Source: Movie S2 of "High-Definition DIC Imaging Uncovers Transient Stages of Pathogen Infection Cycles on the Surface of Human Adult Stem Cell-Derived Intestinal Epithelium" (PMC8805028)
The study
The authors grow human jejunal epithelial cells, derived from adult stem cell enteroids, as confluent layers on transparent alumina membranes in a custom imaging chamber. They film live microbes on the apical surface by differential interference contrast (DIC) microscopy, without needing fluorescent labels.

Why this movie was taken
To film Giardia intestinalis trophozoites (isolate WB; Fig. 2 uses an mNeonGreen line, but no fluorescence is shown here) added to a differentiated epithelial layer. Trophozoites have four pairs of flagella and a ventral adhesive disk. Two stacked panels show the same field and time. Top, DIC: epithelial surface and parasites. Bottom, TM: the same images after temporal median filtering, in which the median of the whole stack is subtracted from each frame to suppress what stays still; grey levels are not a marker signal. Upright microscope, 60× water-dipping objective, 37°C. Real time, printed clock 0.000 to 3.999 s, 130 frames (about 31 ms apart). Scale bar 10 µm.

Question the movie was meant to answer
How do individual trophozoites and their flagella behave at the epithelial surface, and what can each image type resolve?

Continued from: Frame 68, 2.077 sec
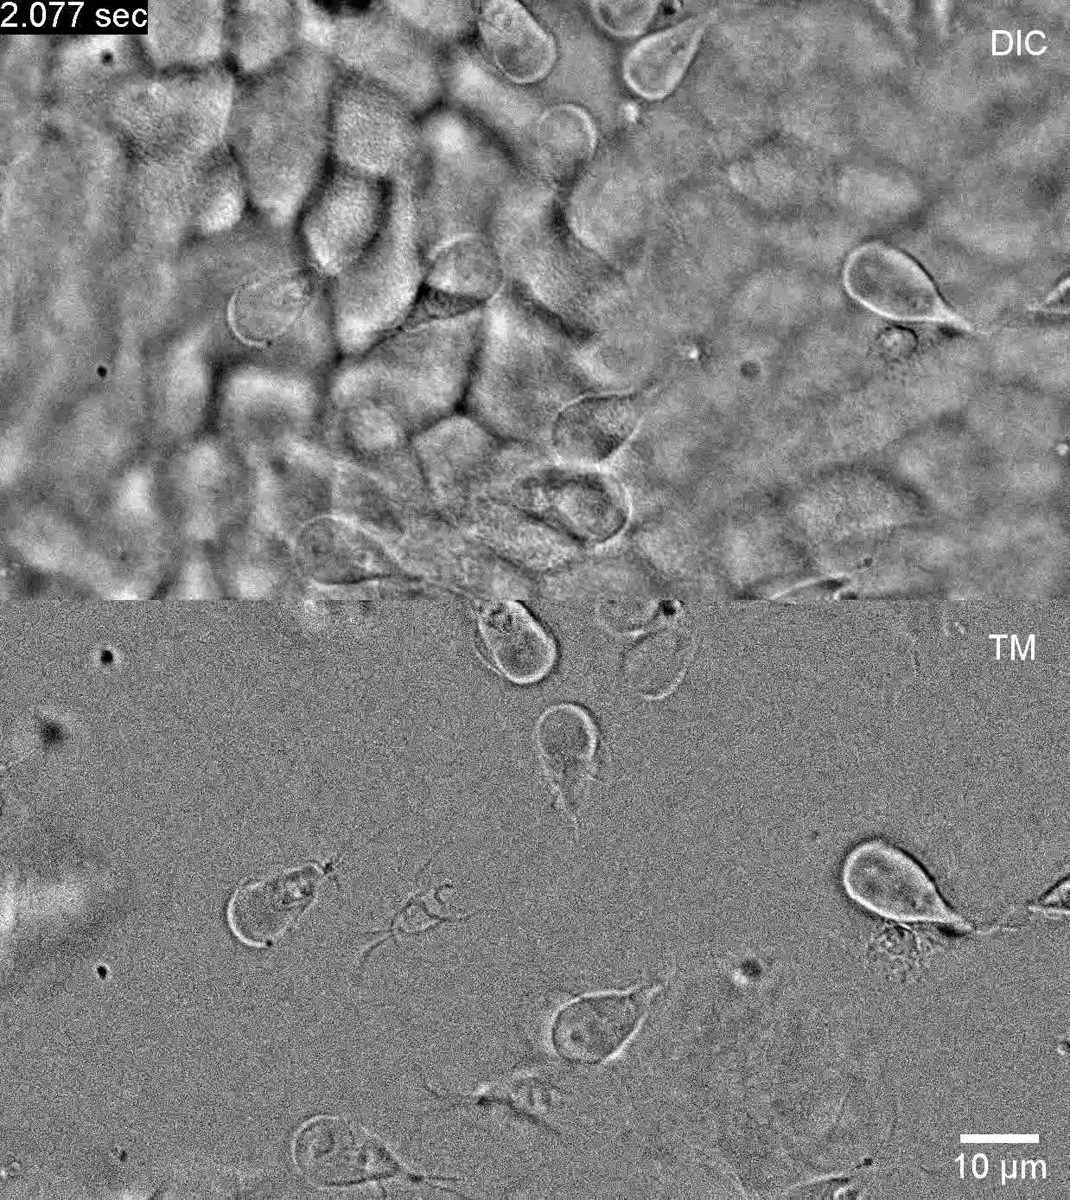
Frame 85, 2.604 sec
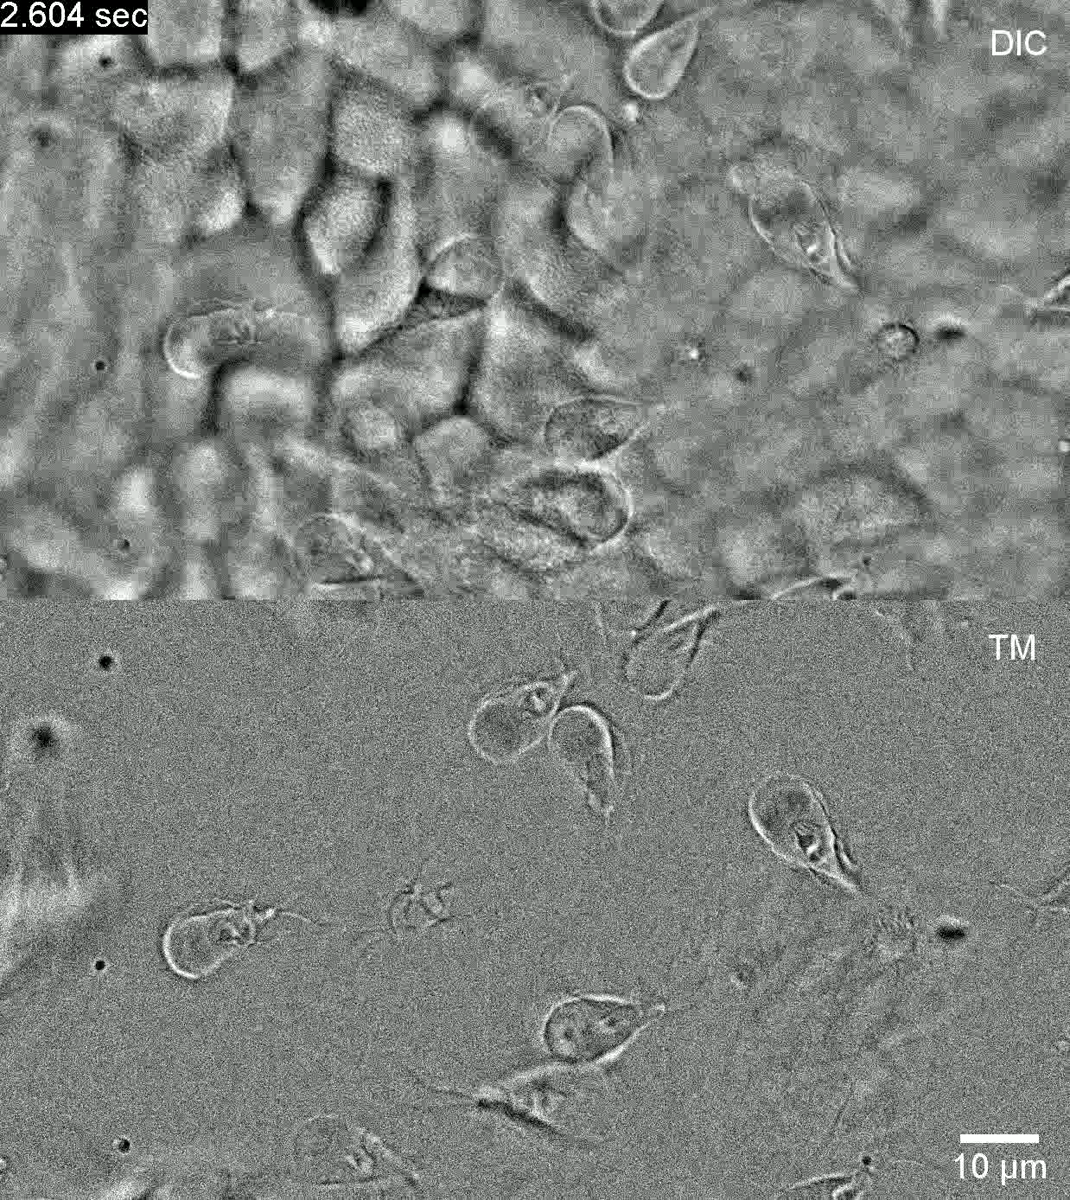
Two trophozoites meet head-on at the mosaic's upper edge, and the incoming cell gets past by turning. The newcomer is the upper of the two parted cells, back from the edge; the other is the cell that had just left the mosaic's margin. Their broad ends abut by about 2.17 s and the newcomer slows to about 10 µm/s for 0.2 s. It then swings through roughly 60°, accelerates to 40–50 µm/s and slides off beside its neighbour, which shifts about 3 µm back and sideways. That displacement suggests the neighbour was at most weakly attached and was pushed, though fluid coupling could contribute. The newcomer's turn probably combines its own flagellar drive with deflection off the contact.

The swimmer over the flatter epithelium recovers, covering about 14 µm at a mean of 26 µm/s, fastest mid-way. Its outline softens and internal structures sharpen, so it probably rolled or changed height above the layer. The granular cluster and a small dark particle stay behind, showing it is not dragging them. The lower parted cell swims 8–9 µm farther off the mosaic, trailing a long flagellum.

The attached cell keeps its position through all of this.

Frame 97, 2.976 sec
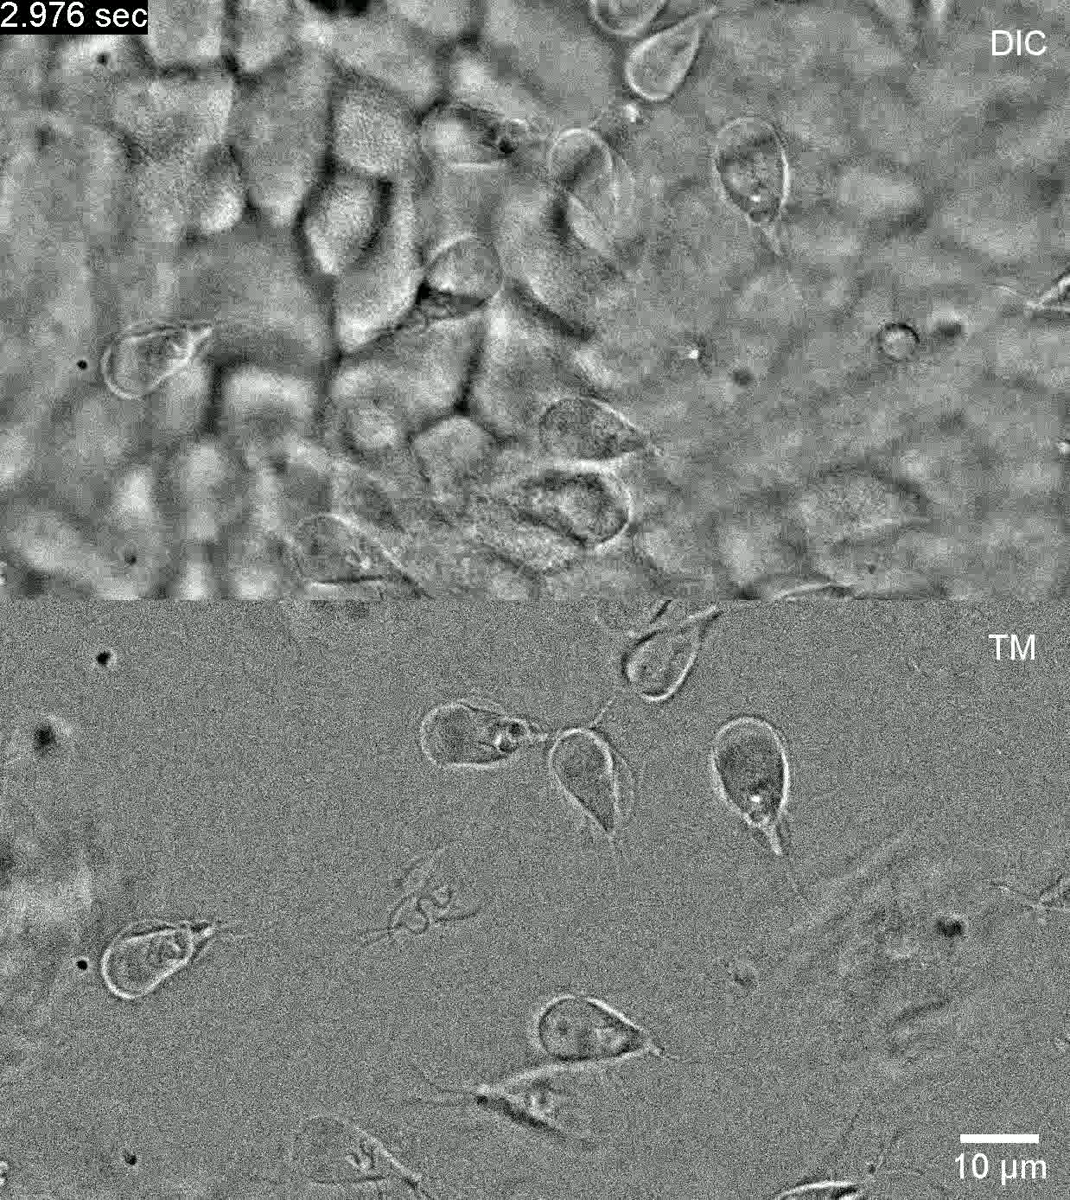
The head-on encounter ends with both parasites intact. The trophozoite leaving it swims broad end first by about 6 µm, near 17 µm/s, and turns 30–40°, its tail sliding across its neighbour's broad end. That neighbour is carried tail-first about 4 µm by 2.85 s, opposite to normal swimming, then reverses and starts forward by 1–2 µm. It was probably pushed and only weakly attached, though fluid from beating flagella could contribute. A thin straight flagellum also spans from the upper-edge parasite to this encounter; which cell owns it is unclear.

The lower parted cell, now off the mosaic, starts slowly, then accelerates to cover about 8 µm. A dark particle ahead of it shifts 2 µm before visible contact, as displaced fluid would predict. The swimmer over the flatter epithelium averages roughly 25 µm/s while turning 20°, its flagella alternately trailing as two splayed strands and bowing out beside its tail.

In the central group, one cell swings its tail about 5 µm while its broad end moves little, fitting partial anterior grip. The attached cell's flagella stretch and curl without shifting its body.

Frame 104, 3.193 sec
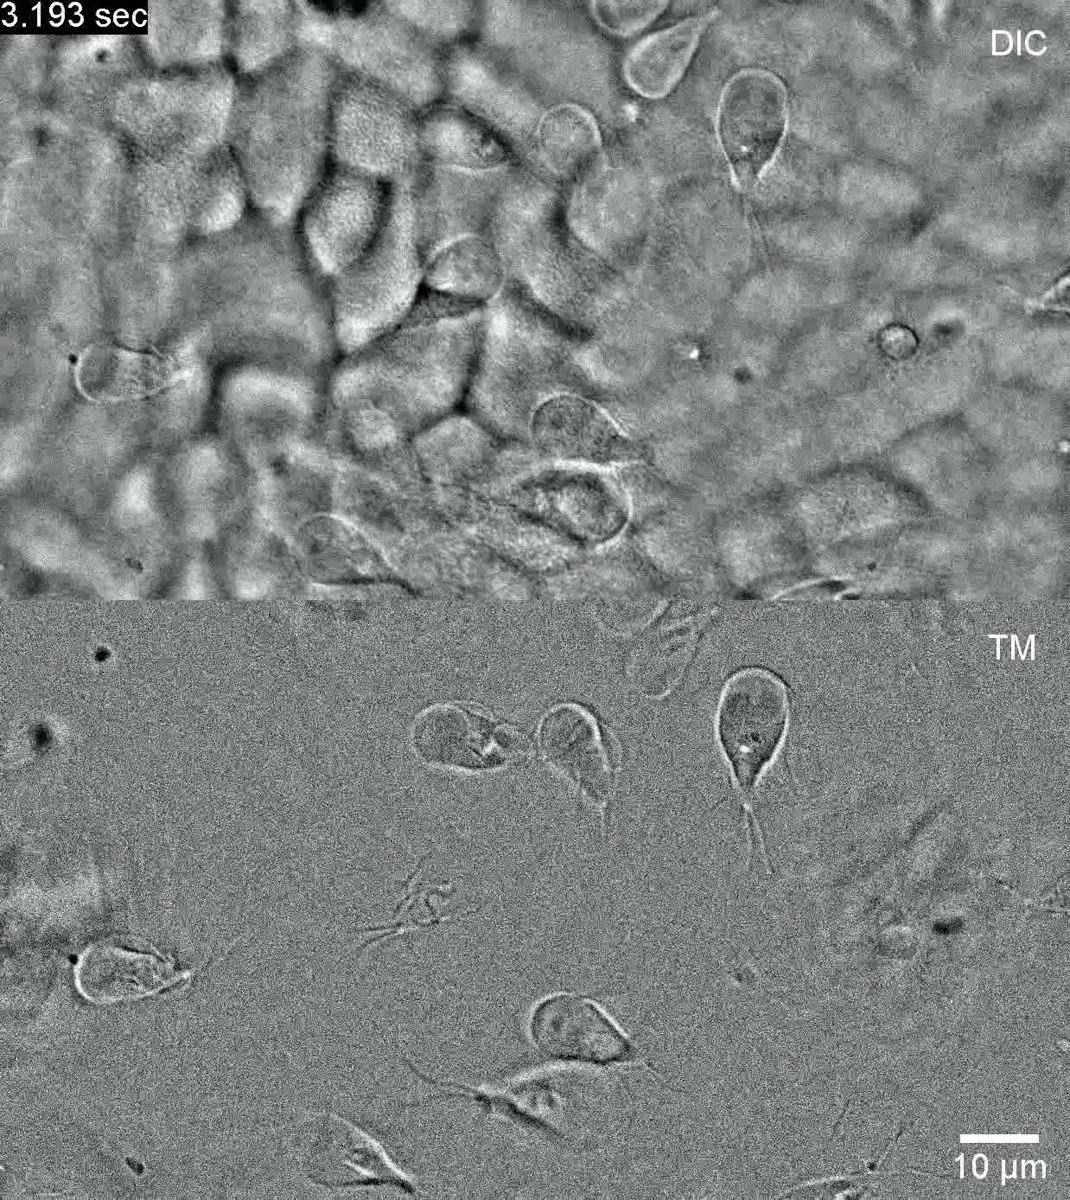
The displaced trophozoite from the head-on encounter keeps swimming forward, which supports the view that it was at most weakly attached. It advances broad end first by 3–4 µm, near 15 µm/s, slowing toward the end and regaining the ground it lost. The cell that pushed past it nearly halts after about 1 µm, its tail still close by, perhaps through weaker drive or crowded flagella.

The swimmer over the flatter epithelium keeps about 27 µm/s while turning some 20°. Two nearly straight flagella trail from its tail while shorter ones change shape along its flank. The trailing pair is probably caudal; other work links caudal flagella to tail flexion and the ventral pair to forward movement (PMC3150270), which fits.

The lower parted cell slows to about 17 µm/s, turns some 25° and reaches the dark particle, now shifting it by contact.

The upper-edge parasite's body fades after subtraction but persists in DIC as it resumes its usual pose, again fitting anterior grip. The attached cell's flagella keep reshaping without travel.

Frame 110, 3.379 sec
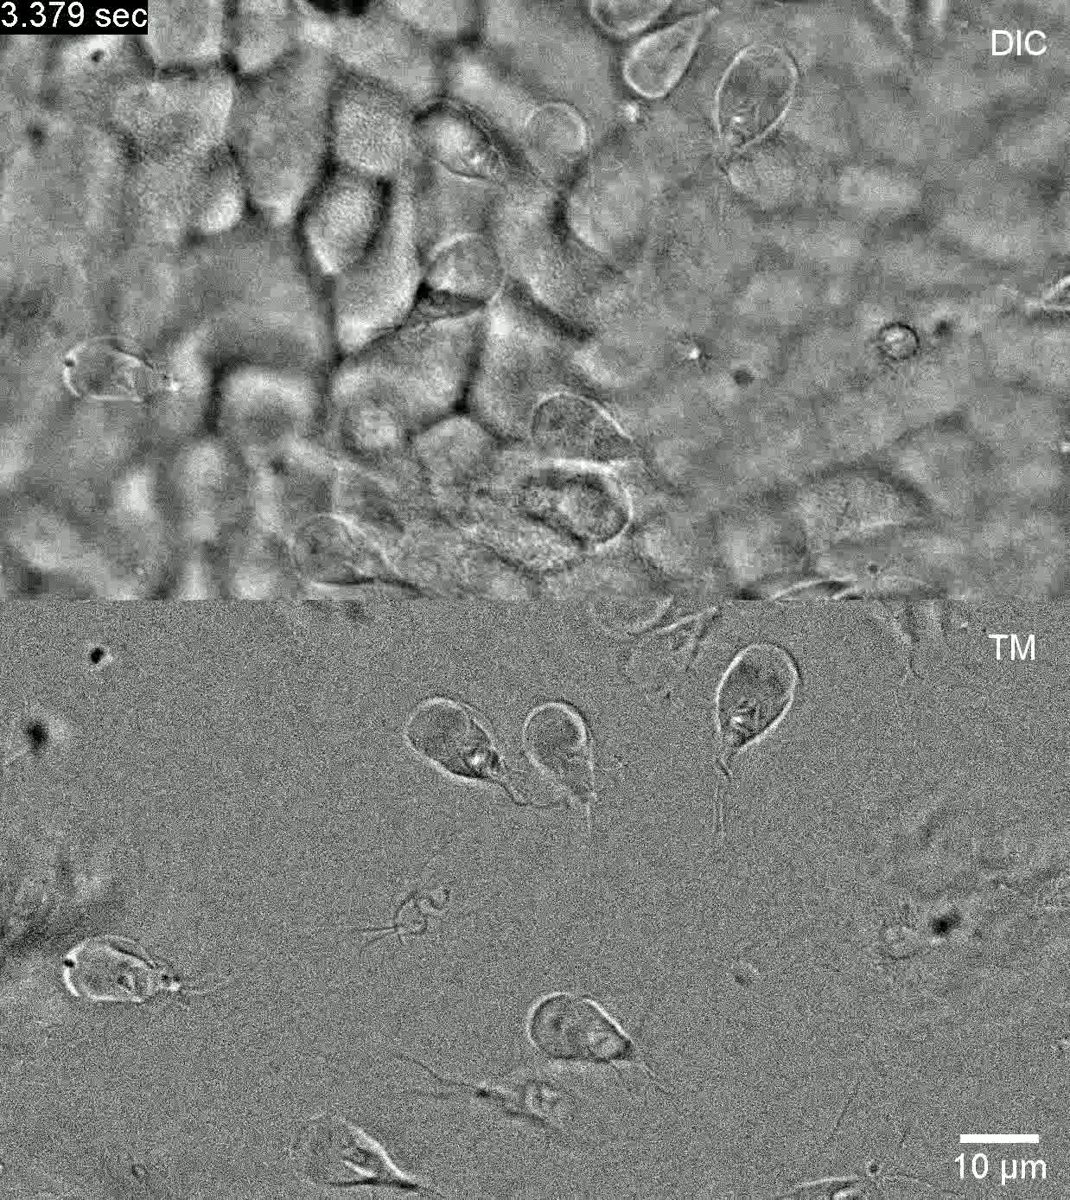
The trophozoites trade travel for turning again. The swimmer over the flatter epithelium slows to about 18 µm/s while its axis turns nearly 20° and its tail swings 3–4 µm, which tail flexion or uneven flagellar beating could cause. The pair at the mosaic's upper edge shifts only 1–2 µm. One cell's tail swings some 25°, its flagellum reaching toward its neighbour, whose narrow, folded-looking outline becomes broad and smooth, probably by rolling about its long axis.

The lower parted cell drops to about 7 µm/s, and its broad end begins to overlap the dark particle. The particle moves about 0.6 µm, little more than two untouched particles nearby, so over this interval slow background drift would be enough to explain it; the cell is barely pushing.

The lower central cell fades after subtraction but persists in DIC, returning toward its long-held pose. The attached cell's flagella pass from a spread to a more closed shape, one phase of their continuing beat, without moving its body.

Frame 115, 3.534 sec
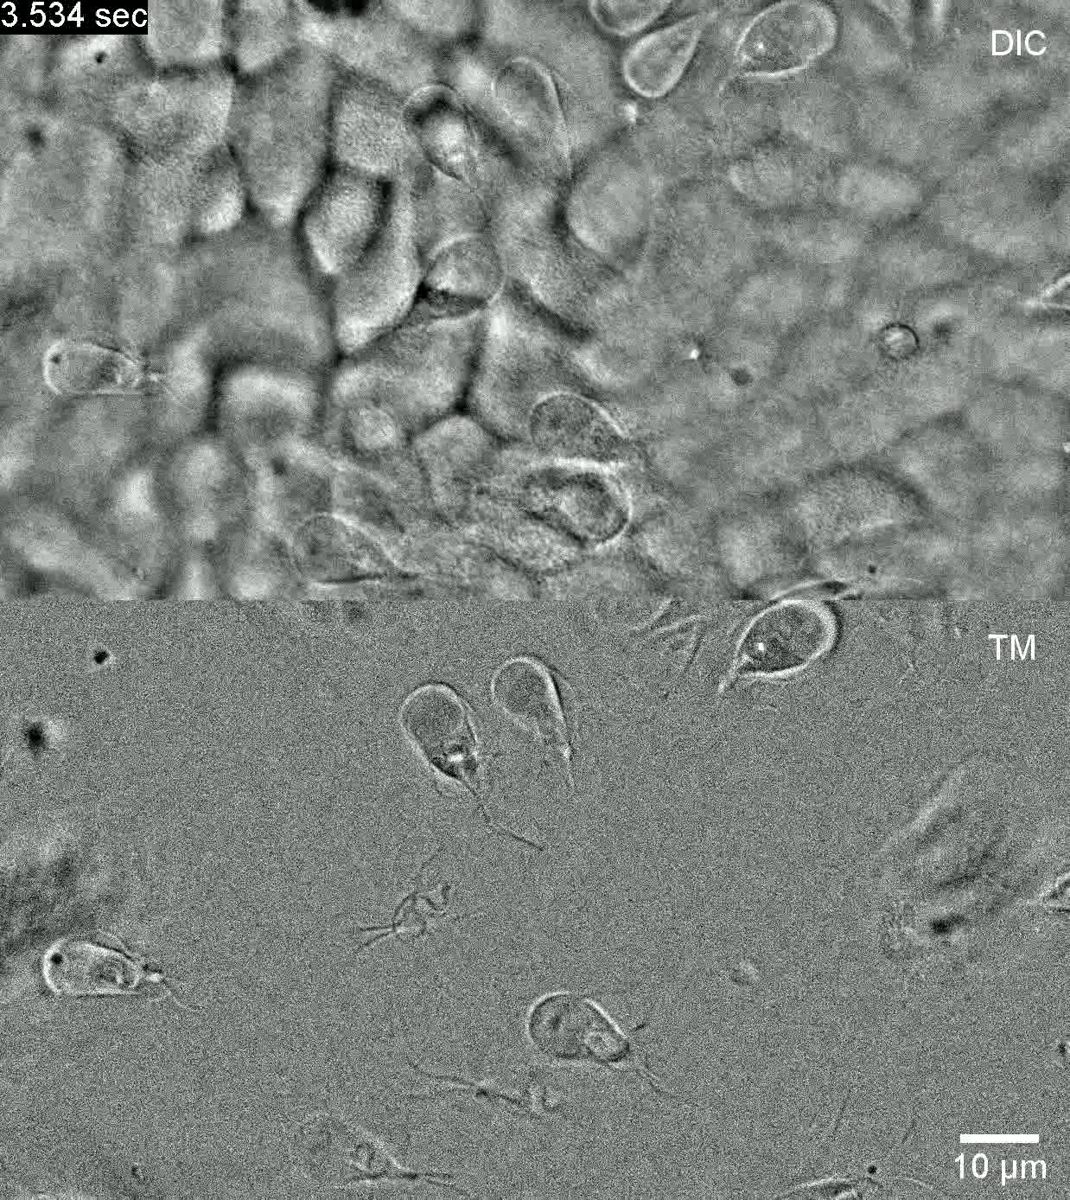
The trophozoites return to fast swimming, and steering again accompanies strong thrust. The swimmer over the flatter epithelium speeds up from a slower first step, covering about 7–8 µm broad end first, near 50 µm/s, while turning some 30°. Its caudal flagella stay almost straight behind the tail through the fastest part, so thrust probably comes from other flagella.

Of the pair at the mosaic's upper edge, the cell that had been pushed back surges 6–7 µm, near 45 µm/s, overtaking its neighbour's flank at about one body length, so the two do not part. The other mainly turns, by 20–25°, and the long flagellum that had reached toward its neighbour now trails free, so no lasting link had formed between them.

The lower parted cell recovers to about 15 µm/s and carries the dark particle some 1.5 µm forward. Untouched particles nearby hardly move, so background drift cannot explain this; pushing or loose adhesion can.

The lowest parasite's body fades after subtraction as its tail returns to a long-held pose, fitting anterior grip. The attached cell's flagella spread again without travel.

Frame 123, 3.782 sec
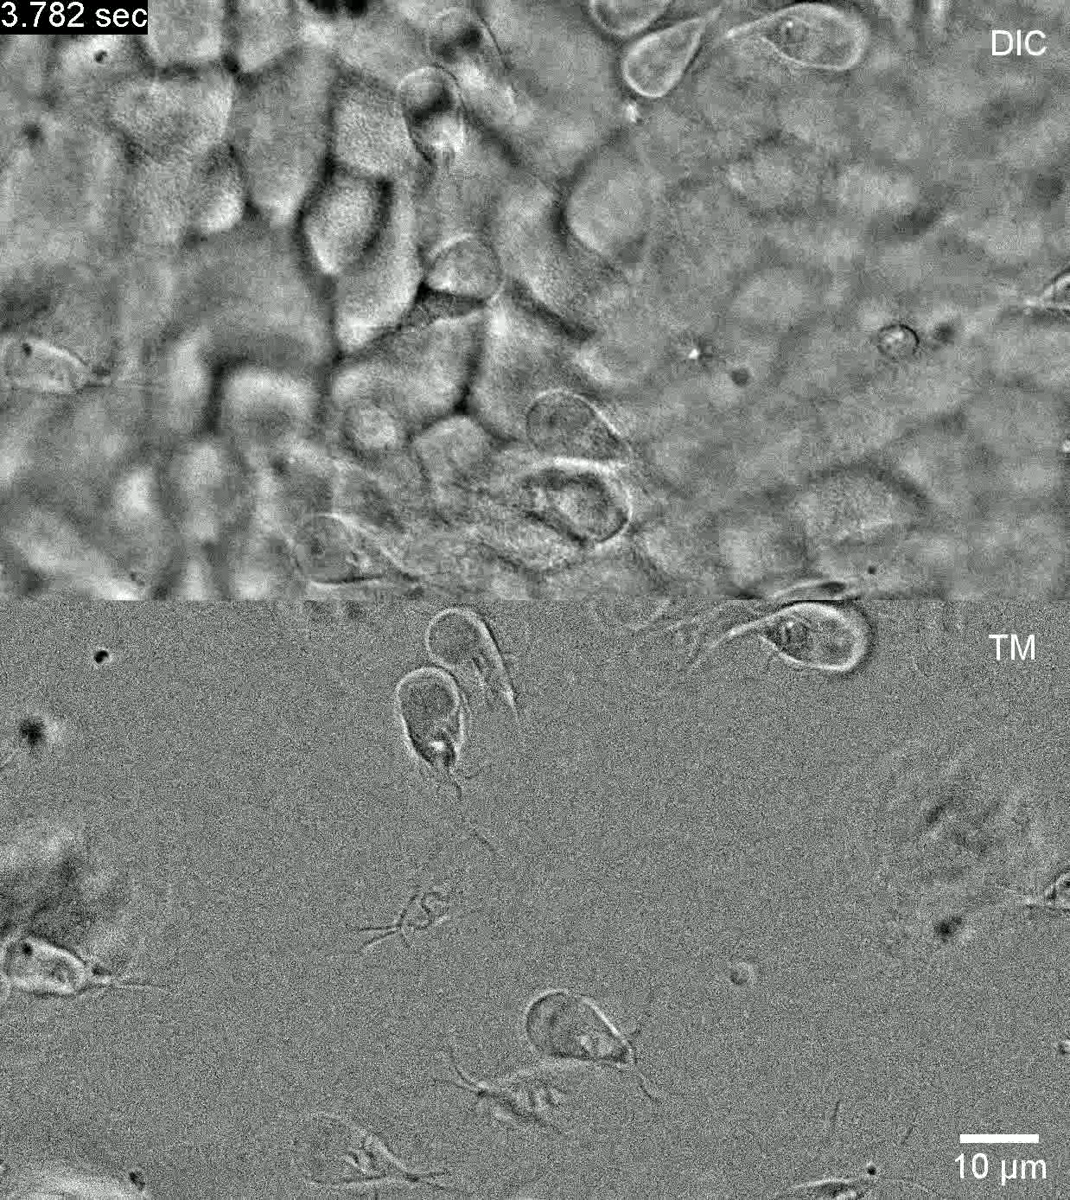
The trophozoites at the mosaic's upper edge come into contact again. The overtaking cell holds its speed for about 10 µm, near 42 µm/s, sliding slightly sideways at the end, until by about 3.63 s its flank touches its neighbour's broad end. The neighbour stays almost still while its tail swings some 15°, then jumps forward about 2 µm in the last 0.06 s, through renewed thrust or drag from the passing cell. No attraction between the cells is shown.

The swimmer over the flatter epithelium drops to about 15 µm/s and turns 35–40°, mostly early, its tail flexed. Its trailing flagella overlap those of the held upper-edge parasite, so not every strand of the fan behind it is its own. Tail flexion or asymmetric beating could steer it.

The lower parted cell recovers to about 25 µm/s and begins leaving the field. The dark particle follows but lags by a few micrometres, fitting pushing or loose adhesion better than firm attachment.

The attached cell and its central neighbours hold position as their flagella reshape.

